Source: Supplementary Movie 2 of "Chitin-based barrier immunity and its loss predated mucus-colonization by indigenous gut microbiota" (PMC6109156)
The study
The authors compare the guts of chordates (tunicates, lancelets, hagfish, ray-finned fish and mice) to ask how the gut lining and swallowed or resident microbes are kept in relation to each other. Lancelets and tunicates are filter-feeders that take in particles with seawater and use mucus secreted by the endostyle, an organ of the pharynx.

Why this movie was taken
It is part of the basic description of feeding in invertebrate chordates; Movie 1 shows a tunicate. Here a living, transparent lancelet, Branchiostoma floridae, is filmed by light microscopy in water containing red polystyrene beads. The beads make water flow and particles visible. No genetic marker, drug or other treatment is mentioned. The paper names the pharynx with gill bars, endostyle, hepatic cecum, stomach and intestine in this animal, but the first and last frames carry no labels. The first frame shows most of the animal, the last a closer view of part of it. Frame interval, playback speed, scale and the cause of the purple tint in the last frame are not given.

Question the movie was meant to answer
Where do the beads go in and around the animal, and how do they move there?

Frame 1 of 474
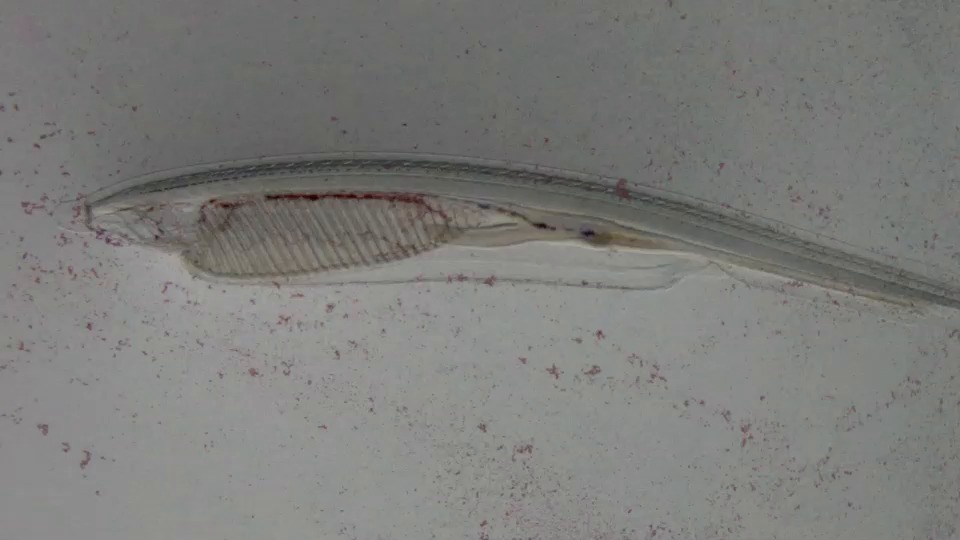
The lancelet feeds by pumping seawater through a sieve. In lancelets generally, cilia on the gill bars draw water in past the oral cirri and push it through the slits into the atrium, from which it leaves by the ventral atriopore. The endostyle, along the pharynx floor, secretes mucus that cilia sweep up the inner faces of the bars. Trapped particles gather in the dorsal epipharyngeal groove and pass back to the gut as a cord. The beads test this route, because they reveal where water goes and where mucus holds particles back.

This animal has evidently been feeding already. Beads lie scattered in the water and near the mouth, but inside the pharynx they are concentrated in a dense line along the roof, just beneath the notochord, with few on the slanted gill bars. That is where the epipharyngeal groove should collect them, so mucus has probably already carried them upward. Behind the pharynx, a thin dark strand and compact clumps lie within the gut, probably bead-laden mucus, though earlier food could look the same. The clear space below the pharynx and gut is the atrium, which holds few obvious beads and ends at a step in the ventral outline, probably the atriopore. One still cannot show flow, so transport is inferred from bead position.

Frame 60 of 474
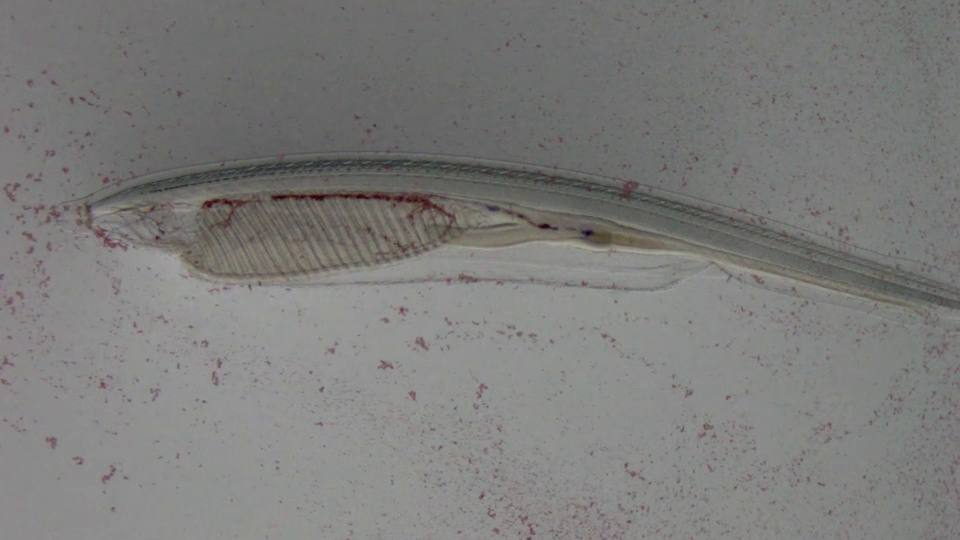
The lancelet is already drawing its captured beads tailward, though slowly, while water circulates outside. The dense roof line slides back by roughly half a gill-bar spacing over bars that stay still, and the front clump on the thread inside the gut moves about as far. The middle clump advances less and the rearmost not at all, so the thread is bunching up against it. Cilia of the epipharyngeal groove and gut are the likely motor. The bars remain sparsely loaded, consistent with mucus retention.

Ventral bead clusters travel steadily toward the head and slightly toward the body, covering about two-thirds of a pharynx length. Below the oral hood some curl down and back, so this is not simple drift of the whole field. Ahead of the mouth most clusters drift away from it, and I cannot follow one in, so intake is not shown. Ciliary pumping could drive this loop, but convection or disturbance of the dish could do the same. The stream is fastest beneath the pharynx and midgut and does not begin as a distinct jet at the atriopore. Most beads along the atrial floor hardly move, so they are probably stuck to the body wall.

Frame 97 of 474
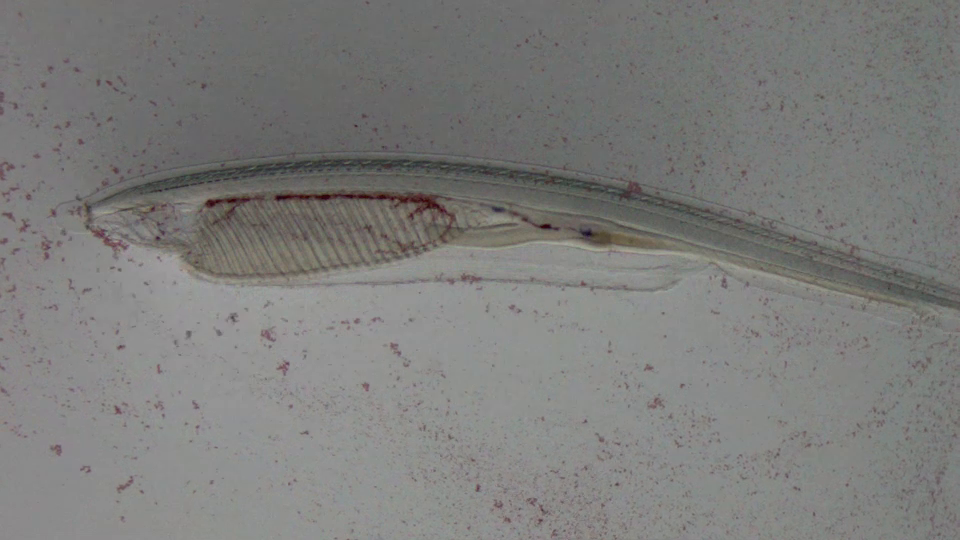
The lancelet keeps drawing captured beads back along the pharynx roof, and a strand on the foremost gill bars is changing shape as it goes. The strand began as a loop hanging from the roof; its forward limb fades and its other limb slides back, leaving one oblique thread that still hangs from a somewhat more continuous roof line. Lateral cilia on the bars drive the water, whereas in lancelets generally the cilia on their inner faces lift mucus toward the epipharyngeal groove, so this is probably slack mucus being reeled in, not yet cleared. At the back of the pharynx, threads look denser and more tangled where they converge toward the gut.

The thread inside the gut also keeps sliding: its front clump moves on, the middle one creeps and the rearmost stays put. Beads are therefore carried along the front of the gut but gather ahead of that last clump, with no passage beyond it.

Outside, ventral clusters keep travelling headward at about the same speed, while deeper ones below the front of the pharynx creep back. Clusters ahead of the oral cirri are about as plentiful as before, and beads persist along the lower hood margin, so swallowing is still not shown.

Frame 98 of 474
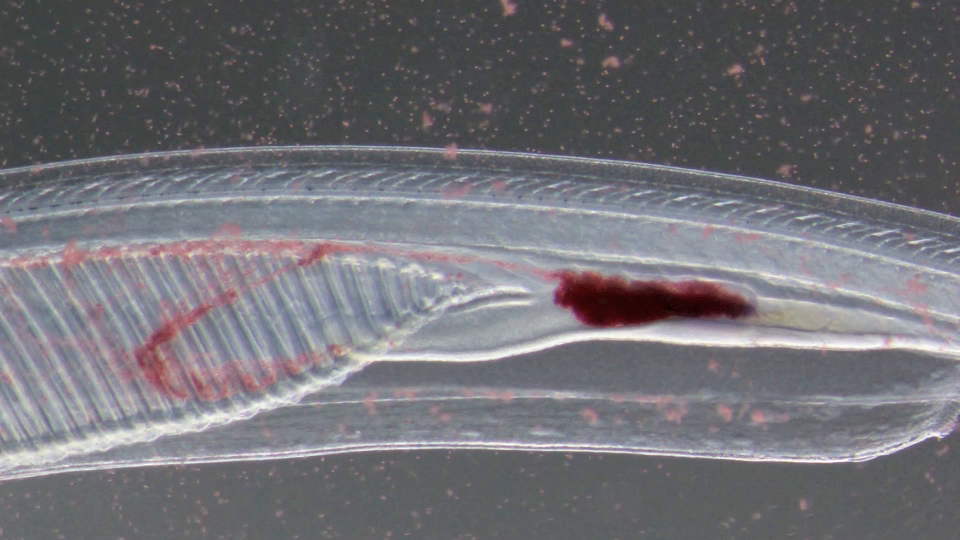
The lancelet's gut now holds a large meal of beads, in place of the thin strand and small clumps seen before. The film has cut to a closer view with different lighting, so this is a later time or another animal, and the filling itself was not filmed.

The feeding route is now more continuous: the bead line along the pharynx roof narrows into a fine thread that runs back over the last gill bars and joins the front of the mass. This supports delivery of a mucus cord from the epipharyngeal groove into the gut, a link that was hard to follow in the earlier, wider view. The beads are far denser here than in the pharynx, so the gut is probably gathering and compacting the cord. The mass ends abruptly before paler contents, perhaps older food.

A hooked, bead-laden strand across the rear gill bars is probably mucus not yet gathered into the groove. The few clusters over the atrium may lie on the body surface.

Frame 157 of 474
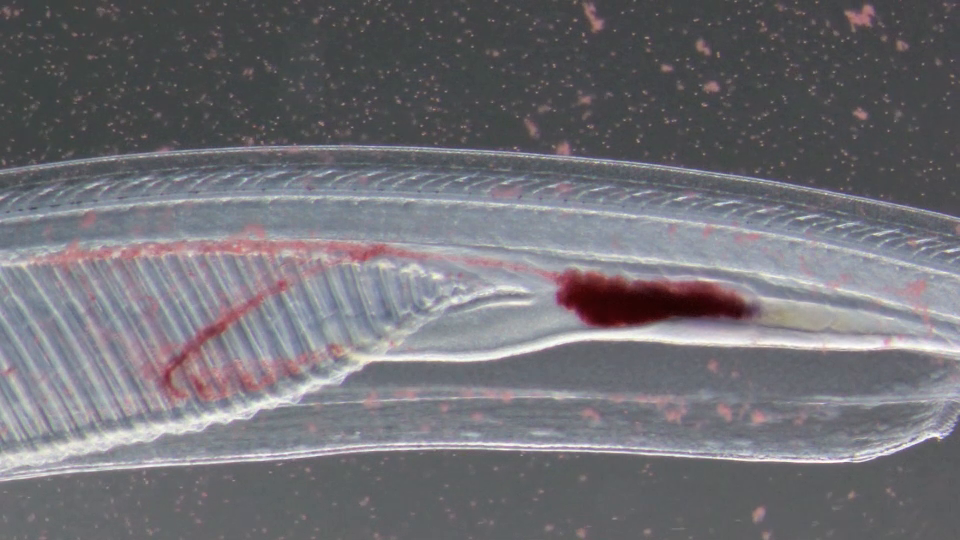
The lancelet is now hauling captured beads backward along the pharynx roof at a pace easy to see, and feeding them into the gut. A dense knot in the roof line slides steadily tailward past several stationary gill bars. The hooked strand slides obliquely up and back at about the same pace, its bend straightening and narrowing as though under tension. Cilia in the epipharyngeal groove are probably pulling on one continuous mucus thread, helped by cilia on the bars. The strand's ventral limb barely moves, so it is probably still held on the bars as slack is taken up. Beads on the thread behind the bars slide at the same pace right up to the bead mass.

The rear end of that mass is meanwhile turning. Its tapered tip swings up and down about six times, each swing shortening from about 12 frames to 7, and the paler contents just behind change in step. The larger front part shows no such motion. In lancelets generally, the cilia of the iliocolon ring spin the food cord, which fits, although a side view cannot exclude rocking. The mass keeps its length, so incoming cord is probably compacted.

Clusters above and across the back also drift tailward, outside the gut. Those over the atrium stay put, which favours adhesion to the body.

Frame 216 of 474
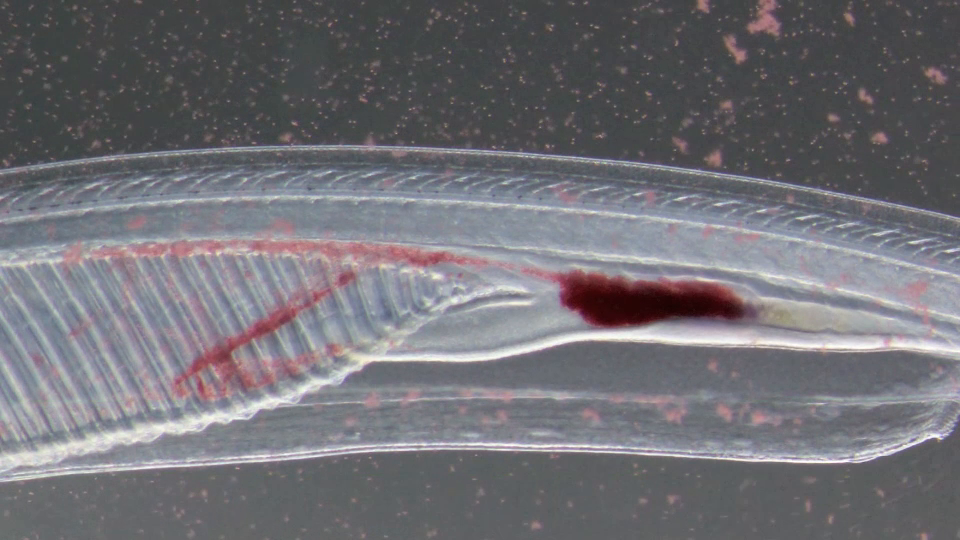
The lancelet keeps reeling its bead-laden mucus into the gut. The knot in the roof line slides past the last few gill bars to the rear of the pharynx, and denser material now leads into the thread, whose beads can be followed to the front of the gut mass. The motion is steady and without pulses, which fits sustained ciliary transport better than muscular gulps.

The oblique strand is being drawn out rather than moving as a unit. Its upper end advances several bars tailward while its lower end barely shifts, so it lengthens. The ventral hook opens into a frayed tuft, probably because cilia pull from above while mucus still stuck to the lower bars yields gradually. New mucus joining from below could also lengthen it.

The rear tip of the gut mass keeps swinging up and down, now at a regular seven to nine frames per swing, and the pale contents behind follow. This is probably the food cord spinning. The mass keeps its length and its border with those contents although thread is entering, so incoming cord is probably compacted there. Most water clusters above the back drift tailward faster than the cord, consistent with the cord being moved separately inside the pharynx.

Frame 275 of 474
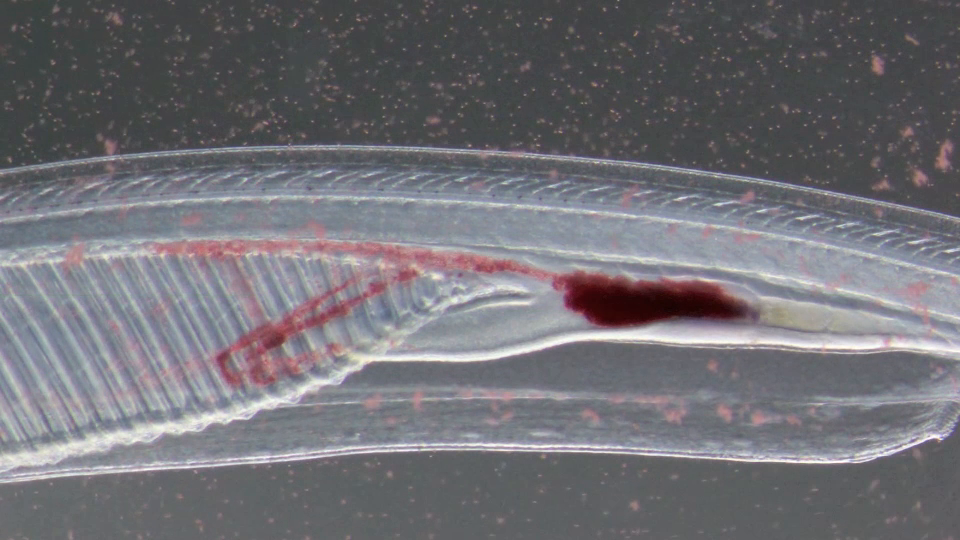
The lancelet is now moving the tail end of this bead load out of the pharynx. The dense part of the roof cord ends several bars farther back than before, leaving only sparse beads ahead, so fewer captured beads are arriving from the front. At the rear, the knot has moved into the stretch beyond the bars, and the thread joining the gut mass is visibly thicker as its beads slide into the mass.

The lower end of the oblique strand, held earlier, now slides up and back, though less than its upper end. This suggests that mucus is peeling off the lower bars as cilia pull from above. The frayed tuft gathers into a narrow loop with two nearly parallel limbs, probably a folded mucus sheet, although threads on the left and right pharynx walls could overlap this way. A faint thread along one bar links it to the roof.

The gut mass keeps its length and rear border while its rear tip goes on swinging every six to nine frames, so the spin persists as the load arrives. Only the tail end visibly turns, which suggests the drive acts there or that the bulky front part is too dense to show it.

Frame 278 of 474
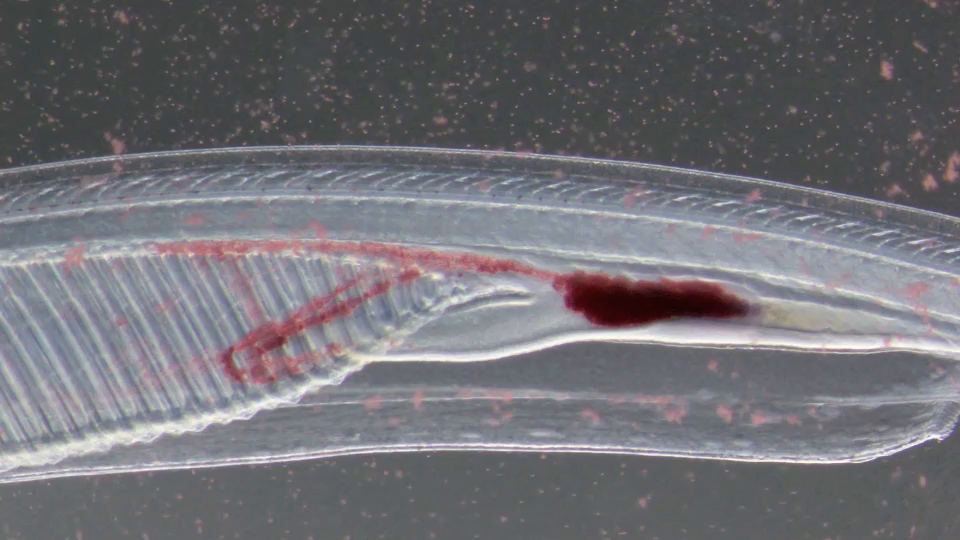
The lancelet keeps drawing mucus toward its gut, but this interval is too short for much progress. The loop on the rear gill bars shifts slightly up and back, and its forward bend looks rounder and more open, while the oblique limbs keep their attachment near the roof. This fits slow peeling of mucus from the bars under ciliary pull. The roof cord barely advances, and the bead mass in the gut neither grows nor moves along.

The rear tip of the mass and the paler contents just behind it shift slightly without moving tailward. Three frames are less than half of one of the swings seen before, so this small change fits a cord still turning in place, probably driven by cilia of the iliocolon ring as in lancelets generally.

Clusters in the water above the back drift farther tailward than the cord moves, again separating outside flow from transport inside the pharynx.

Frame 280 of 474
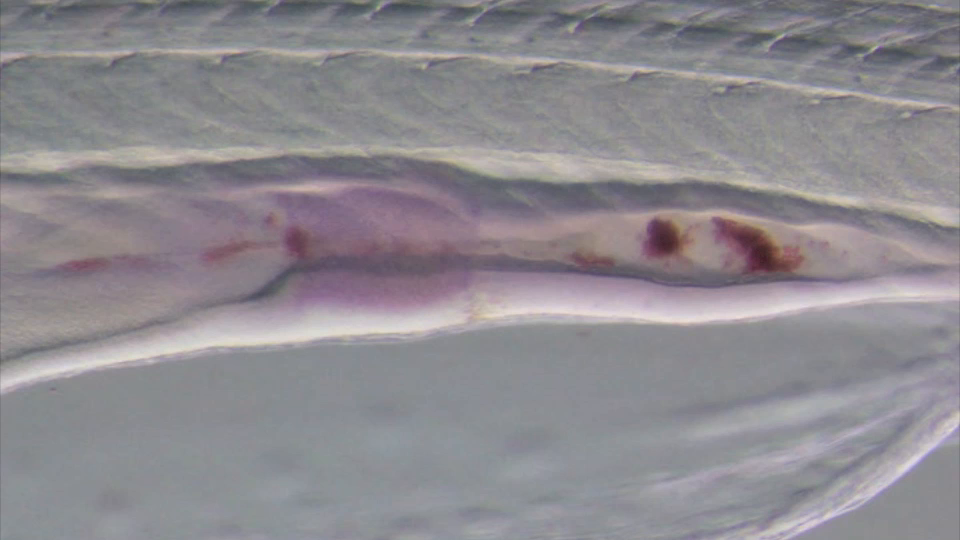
The lancelet's gut now carries beads as a broken series of clumps instead of the single dense mass. The film has cut to a closer view of the gut above the rear of the atrium, so this is another time or animal, and neither the breakup nor any onward passage was filmed.

Toward the head, beads form short streaks along a thin axial strand, which suggests they remain bound in a mucus cord rather than loose in the lumen. The strand meets a small knot and continues only faintly through the next stretch. Behind that, two compact clumps sit in a wider segment, separated by pale material that is probably mucus or other food. Uneven feeding could produce this spacing, as could rotation and compaction by gut cilia.

The tinted stretch may include the iliocolon ring, where cilia turn the cord in lancelets generally. The tint also spills beyond the gut wall, so it does not define that tissue. Rotation cannot yet be judged.

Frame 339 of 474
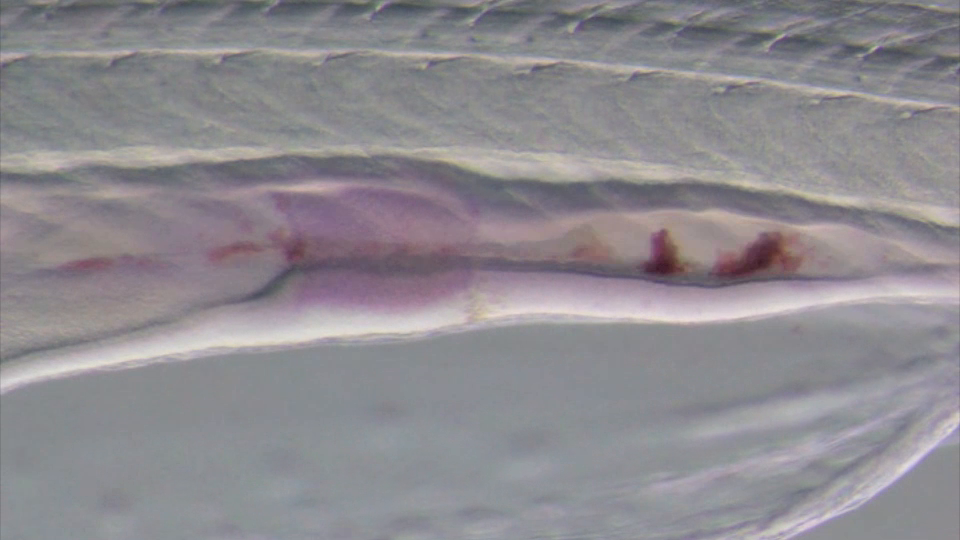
The lancelet's gut is spinning its food cord about the cord's long axis, here clearly enough to count turns. Behind the tinted stretch, the two compact bead clumps swing together between the upper and lower sides of the lumen a little more than four times, once every 13 to 14 frames. In each turn the rear clump goes from a narrow slanted sheet to a broad face to a sheet of opposite slant and back, as an oblique sheet turning fully would. The smaller streak just ahead leads the forward clump by about a quarter turn, and that lead stays fixed, so mucus probably binds all three into one turning body.

The gut wall shows no travelling constriction, so cilia are a better explanation than peristalsis. The turning first shows faintly inside the tinted stretch and becomes clear behind it, which suits a drive at the iliocolon ring, where cilia spin the cord in lancelets generally. The turning direction is unclear.

The clumps make no tailward progress. Bead streaks toward the head do creep tailward along the thin axial strand, against a still gut wall, so new cord is arriving slowly while the clumps spin in place.

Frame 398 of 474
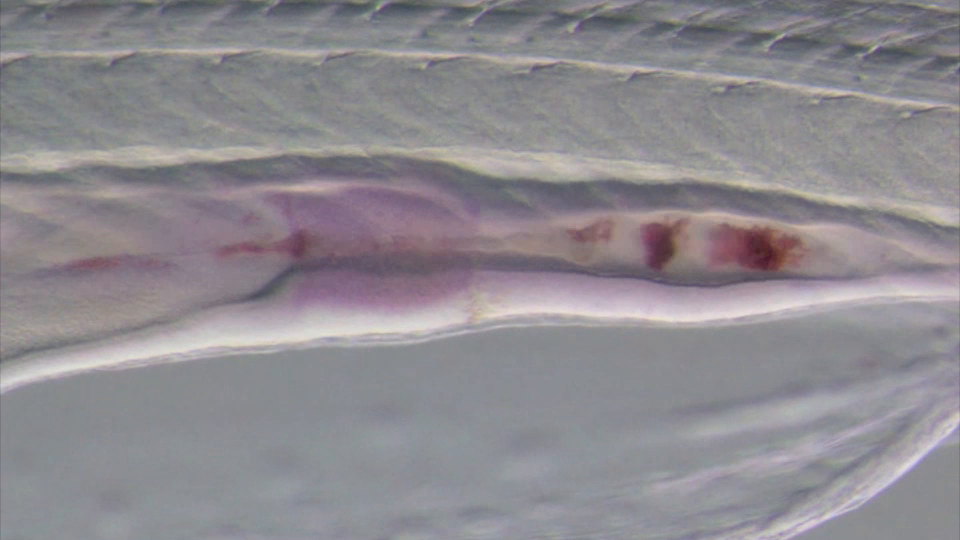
The lancelet's gut keeps spinning its food cord in place, steadily enough to suggest a continuous ciliary drive. All three bead patches regain the same arrangement every 13 to 14 frames, as before, so the cord makes a little more than four turns here. The rear clump alternates between opposite slants, broadening between them as it turns from edge-on to face-on. That fits an oblique sheet or coil of bead-laden mucus rotating, better than contents rocking up and down.

The clumps hold their spacing and shape when the same phase returns, so mucus still binds them together and the spin is not visibly breaking them up. They make no tailward progress, and the wall stays unconstricted, again arguing against peristalsis. Rotation thus probably prolongs contact with enzymes while onward transport remains slow.

Toward the head, the bead streaks go on creeping tailward along the thin axial strand, and the nearer one now all but reaches the knot. New cord is therefore being delivered, slowly, to the front of the tinted stretch. The streaks do not swing at the clumps' rate, so the cord there is either turning too close to its axis to show or not yet caught up in the spin.

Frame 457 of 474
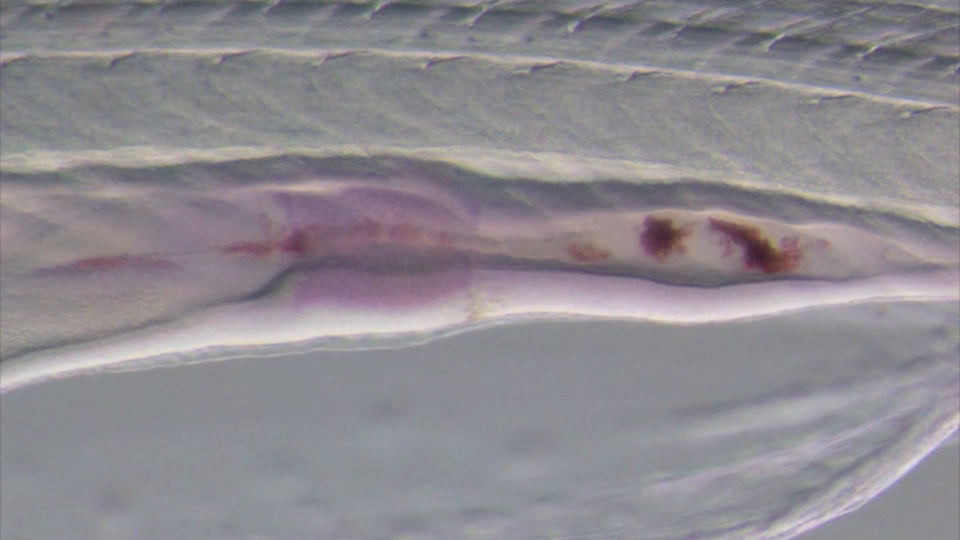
The lancelet's gut keeps its food cord spinning at an almost undiminished rate, again a little more than four turns at about 14 frames each, so whatever drives it is sustained. The rear clump returns to the same narrow slanted sheet once per turn and to the opposite slant half a turn later, broadening face-on between. The small streak ahead still reaches top and bottom about a quarter turn before the forward clump. Because that lead has not grown, the cord turns almost as one piece without visibly winding up. Beads may be arranged helically.

The main change is in the tinted stretch. Partway through, the contents there swell upward, first at its rear and then farther forward, and bead patches come into view above the axial strand and stay. Just behind, the narrow part of the cord swings less widely than before. More cord has probably entered here and bowed out, because the headward streaks keep creeping tailward while the clumps gain no ground. A relaxation of the gut wall could also make room.

The wall behind stays unconstricted, so ciliary rotation remains the best explanation.

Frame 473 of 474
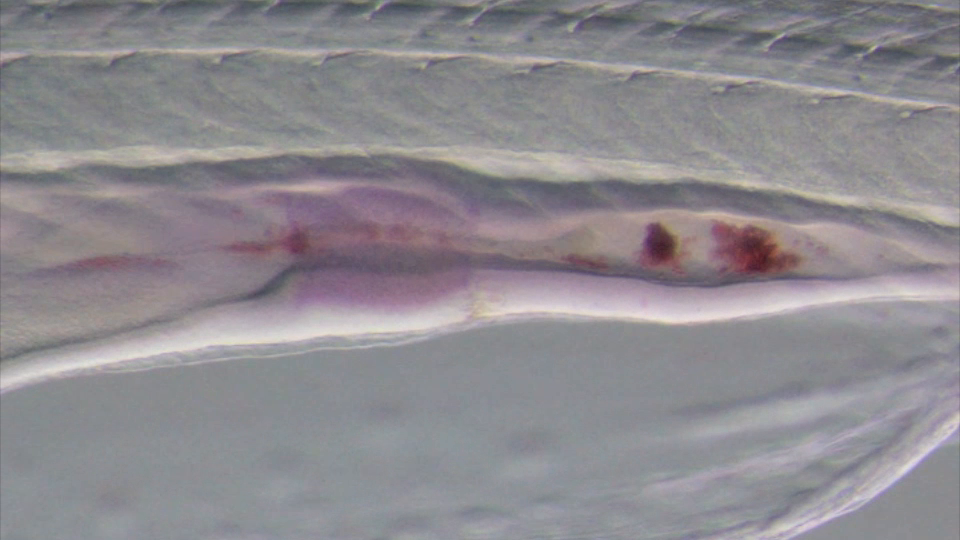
The lancelet's gut goes on spinning its food cord, completing one full turn in about 14 frames and starting another. The forward clump sinks from high to low and rises again, while the rear clump goes from sheet to broad face, to oppositely slanted sheet and back. All three bead patches regain their starting arrangement, and the headward streak again leads the forward clump by roughly a quarter turn.

That lead would suit a cord twisted by a drive nearer the head, such as the iliocolon ring, but uneven bead placement could produce it too. The clumps return to almost the same place and shape, so mucus holds them together and tailward transport per turn is negligible. With the wall still unconstricted, cilia remain the likely motor.

The contents of the tinted stretch stay raised, with their bead patches still in view, so the change there is lasting rather than one phase of the spin. The interval is too short to judge further delivery along the axial strand, and the turning direction is still unresolved.

